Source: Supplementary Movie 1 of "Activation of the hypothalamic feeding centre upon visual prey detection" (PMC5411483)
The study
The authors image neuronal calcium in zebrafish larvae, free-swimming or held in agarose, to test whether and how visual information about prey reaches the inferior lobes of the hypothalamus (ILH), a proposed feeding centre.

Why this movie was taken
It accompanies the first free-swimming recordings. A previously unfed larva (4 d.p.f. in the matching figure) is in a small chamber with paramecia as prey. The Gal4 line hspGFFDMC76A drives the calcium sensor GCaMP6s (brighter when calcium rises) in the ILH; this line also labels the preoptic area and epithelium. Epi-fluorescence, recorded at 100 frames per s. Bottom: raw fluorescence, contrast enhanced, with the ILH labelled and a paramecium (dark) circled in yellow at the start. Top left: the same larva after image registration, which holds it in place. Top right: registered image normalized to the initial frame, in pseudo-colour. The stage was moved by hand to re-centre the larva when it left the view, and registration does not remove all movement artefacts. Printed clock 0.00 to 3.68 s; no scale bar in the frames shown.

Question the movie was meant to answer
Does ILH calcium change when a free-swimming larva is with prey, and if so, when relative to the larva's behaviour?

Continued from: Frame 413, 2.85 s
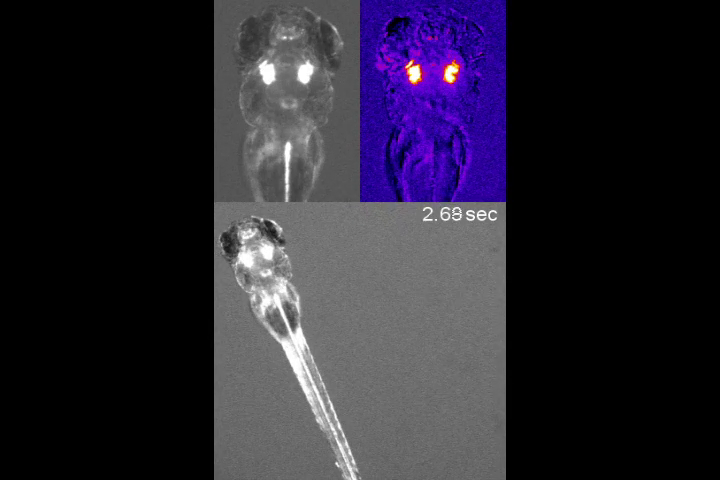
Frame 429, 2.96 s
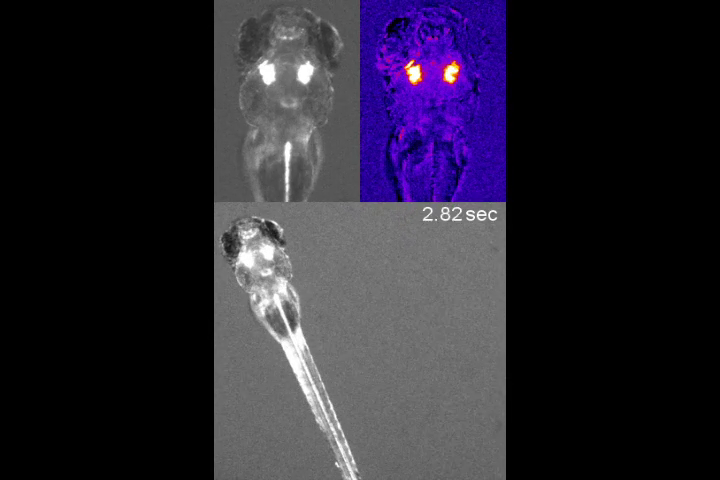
The inferior lobes stay highly active while the larva rests, with no sign yet of the response winding down. From 2.69 to 2.76 s on the clock both lobes keep the same strong GCaMP6s signal, and their less saturated margins do not shrink, so display saturation is unlikely to be hiding a large fall. The sensor decays slowly, so this short stretch adds little by itself. Together with the plateau since about 2.4 s, though, it favours continued firing over a remnant of the lunge.

The trunk stays straight and the head nearly still, so ongoing swimming is not sustaining the signal. From about 2.77 s faint texture shifts behind the head and near the pectoral fin bases, and the lobes and the tissue around them brighten together by a few percent. That shared change points to a slight change of head pose or focus rather than extra firing. The movement is probably in the fins, heart or gill region, and it is too weak to read as swallowing. With the paramecium still unseen, a persistent hunting state and feedback from captured prey remain equally open.

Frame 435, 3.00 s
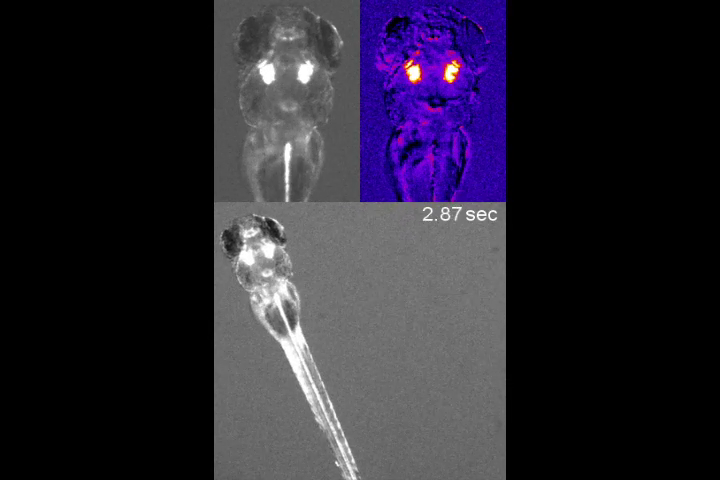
The larva makes a small, quick movement behind its inferior lobes while the lobes themselves stay strongly active. Between about 2.83 and 2.85 s on the clock, the labelled midline patch behind the lobes shifts backward relative to them, leaving a dark gap with a brighter rear edge in the normalized map, and then holds to 2.87 s. The head creeps slightly forward, tissue near the pectoral fin bases shifts too, and the trunk stays straight, so this is not a swim bout. Paired dark and bright edges point to displacement rather than neuronal calcium.

A jaw, hyoid or gill-region movement could produce this, perhaps for breathing or handling food, but a slight head pitch would also separate structures at different depths. It therefore hints at mouth activity without demonstrating swallowing.

GCaMP6s remains near its plateau in both lobes. The slender streak at the front of one lobe has been there since the larva came to rest after the lunge, and a matching one sharpens on the other lobe with this movement. They probably reflect pose or neighbouring labelled tissue, so the lobes show no separate response to the movement.

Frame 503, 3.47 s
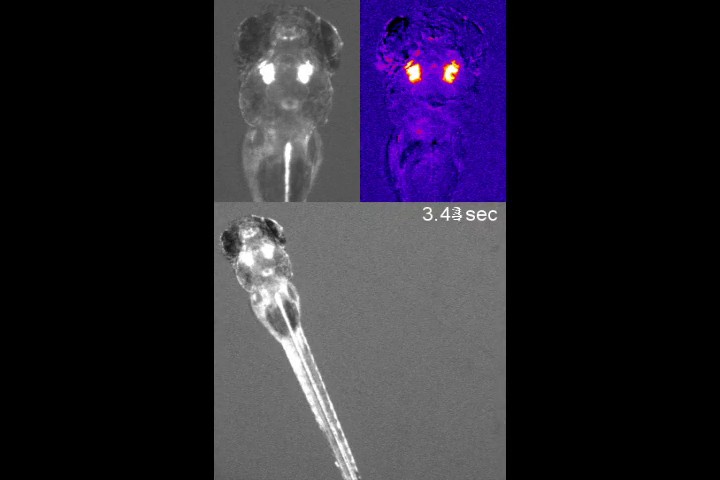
The larva stays at rest, and its inferior lobes remain highly active well after the lunge. The displacement behind them largely relaxes by about 2.96 s on the clock, then fades more slowly, as do the flank and midline edges. Nothing repeats through about 3.43 s, so this looks like a single small jaw, gill-region or postural adjustment rather than rhythmic swallowing or breathing.

GCaMP6s holds steady in both lobes to about 3.2 s as those artefacts fade, which separates the lobe signal from movement. The plateau has by then lasted more than 0.7 s. Some of that persistence could be slow sensor decay, but so flat a signal makes continued firing likely, driven by a lasting hunting or feeding state or by input from captured prey.

After about 3.2 s both lobes begin to dim very slightly and their unsaturated margins start to fade, while the bright midline stripe of the trunk stays constant. This may be the first sign that the drive is easing, although it amounts to only a few percent of the rise. No prey can be identified near the head, so capture remains unproven. The streaks at the lobes' front margins persist with the new resting pose.

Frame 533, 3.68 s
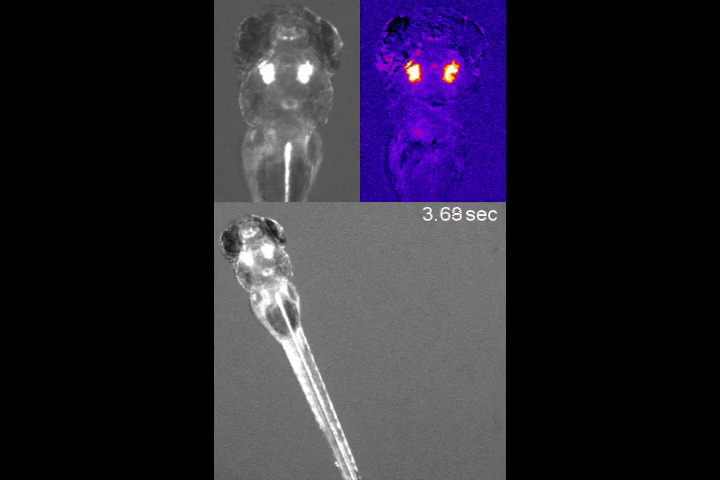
The larva stays at rest, and its inferior lobes remain strongly active to the end of the recording but have begun to wind down. From 3.43 to 3.68 s on the clock the trunk, fins and head hold their pose. GCaMP6s slips slowly in both lobes, and the brightest zone of one visibly shrinks. Since the plateau at about 3.0 s the signal has lost roughly 6 to 7% of its rise, while the bright midline stripe of the trunk has not dimmed, so bleaching or defocus is an unlikely cause. Because the lobe centres are saturated, the true fall may be larger. About 1.7 s after the lunge, firing has probably eased; a slow sensor would hide how far.

Across the episode, lobe calcium rose before the first visible swim and before the eyes converged, stayed raised through the approach and was highest after the lunge, once the eyes had diverged. That fits prey-evoked drive joined later by a lasting hunting state or by mouth and taste input. Capture was never resolved, and this single episode has no prey-free comparison, so it shows timing but cannot separate vision, arousal and feeding feedback.

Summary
In the accepted hunting circuit, retinal signals about small moving prey reach the tectum and pretectum, which recruit hindbrain and spinal motor circuits. This movie tests whether the inferior lobes are engaged too. GCaMP6s rose by about 10 to 15% in the two lobes over the first 0.4 s, while the prey approached and the larva stayed still. The pectoral fins opened and the eyes converged, from about 59° to 75°, at 0.82 to 0.92 s. The larva then pursued in short, fin-driven bouts with pauses, and reoriented by a few degrees after the paramecium crossed its midline (1.32 s) and by about 20° at 1.74 to 1.79 s. Lobe calcium stayed raised, and at times climbed, through the still pauses. At 1.92 to 1.96 s axial muscles drove a fast lunge over the prey's last visible position; by 2.00 s the trunk had straightened and the eyes had diverged. As the larva came to rest, lobe calcium climbed steeply, was near its highest level by about 2.4 to 2.5 s, held to about 3.2 s and then slipped slightly by 3.68 s. Capture and swallowing were never resolved.

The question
Partly. Inferior lobe calcium clearly changes with prey present: it rises before the first visible swim (0 to 0.5 s), stays raised during pursuit (1.13 s) and is strongest at rest after the lunge (2.11 to 3.68 s). The still frames are the best evidence, because the signal is confined to the paired lobes; frames such as 1.76 s are too blurred to judge. The early rise cannot be swimming feedback, and the eye angle stayed constant until about 0.82 s, so no new convergence preceded it; the eyes may, however, have been partly converged when the movie began. This movie has no period before prey and no prey-free control, so it cannot show that vision causes the rise, or separate vision from arousal, motor preparation or, later, feeding feedback. A companion movie of an agarose-held larva helps: its plotted lobe signals are flat until the paramecium nears, rise without swimming and fall as it leaves.

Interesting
First, lobe activity peaks after the lunge and stays near its peak for about a second. The rise is convincing; its cause is not. Mouth or taste input, or a lasting hunting state, could drive it. In other work these hypothalamic neurons respond to prey in paralysed larvae but more strongly when prey is eaten (PMC6799978). Compare captures with misses, or remove prey just before the strike, while imaging the jaw.

Second, the eyes lose their convergence as the lunge ends, from about 73° to 45° (2.11 s against 1.9 s), just as lobe activity starts its steepest increase. The lobes may therefore encode something other than the eye-convergence command. Confidence is fairly high for the eye movement and moderate for the interpretation, because pose also changed; measuring eye angles alongside lobe calcium across many hunts would test it.

Third, the bout at 1.60 to 1.68 s carried the larva forward without turning toward the prey, and the next bout corrected its heading. Each bout may be set by earlier visual information. This is tentative from one example; displacing virtual prey before or during bouts would measure the delay.

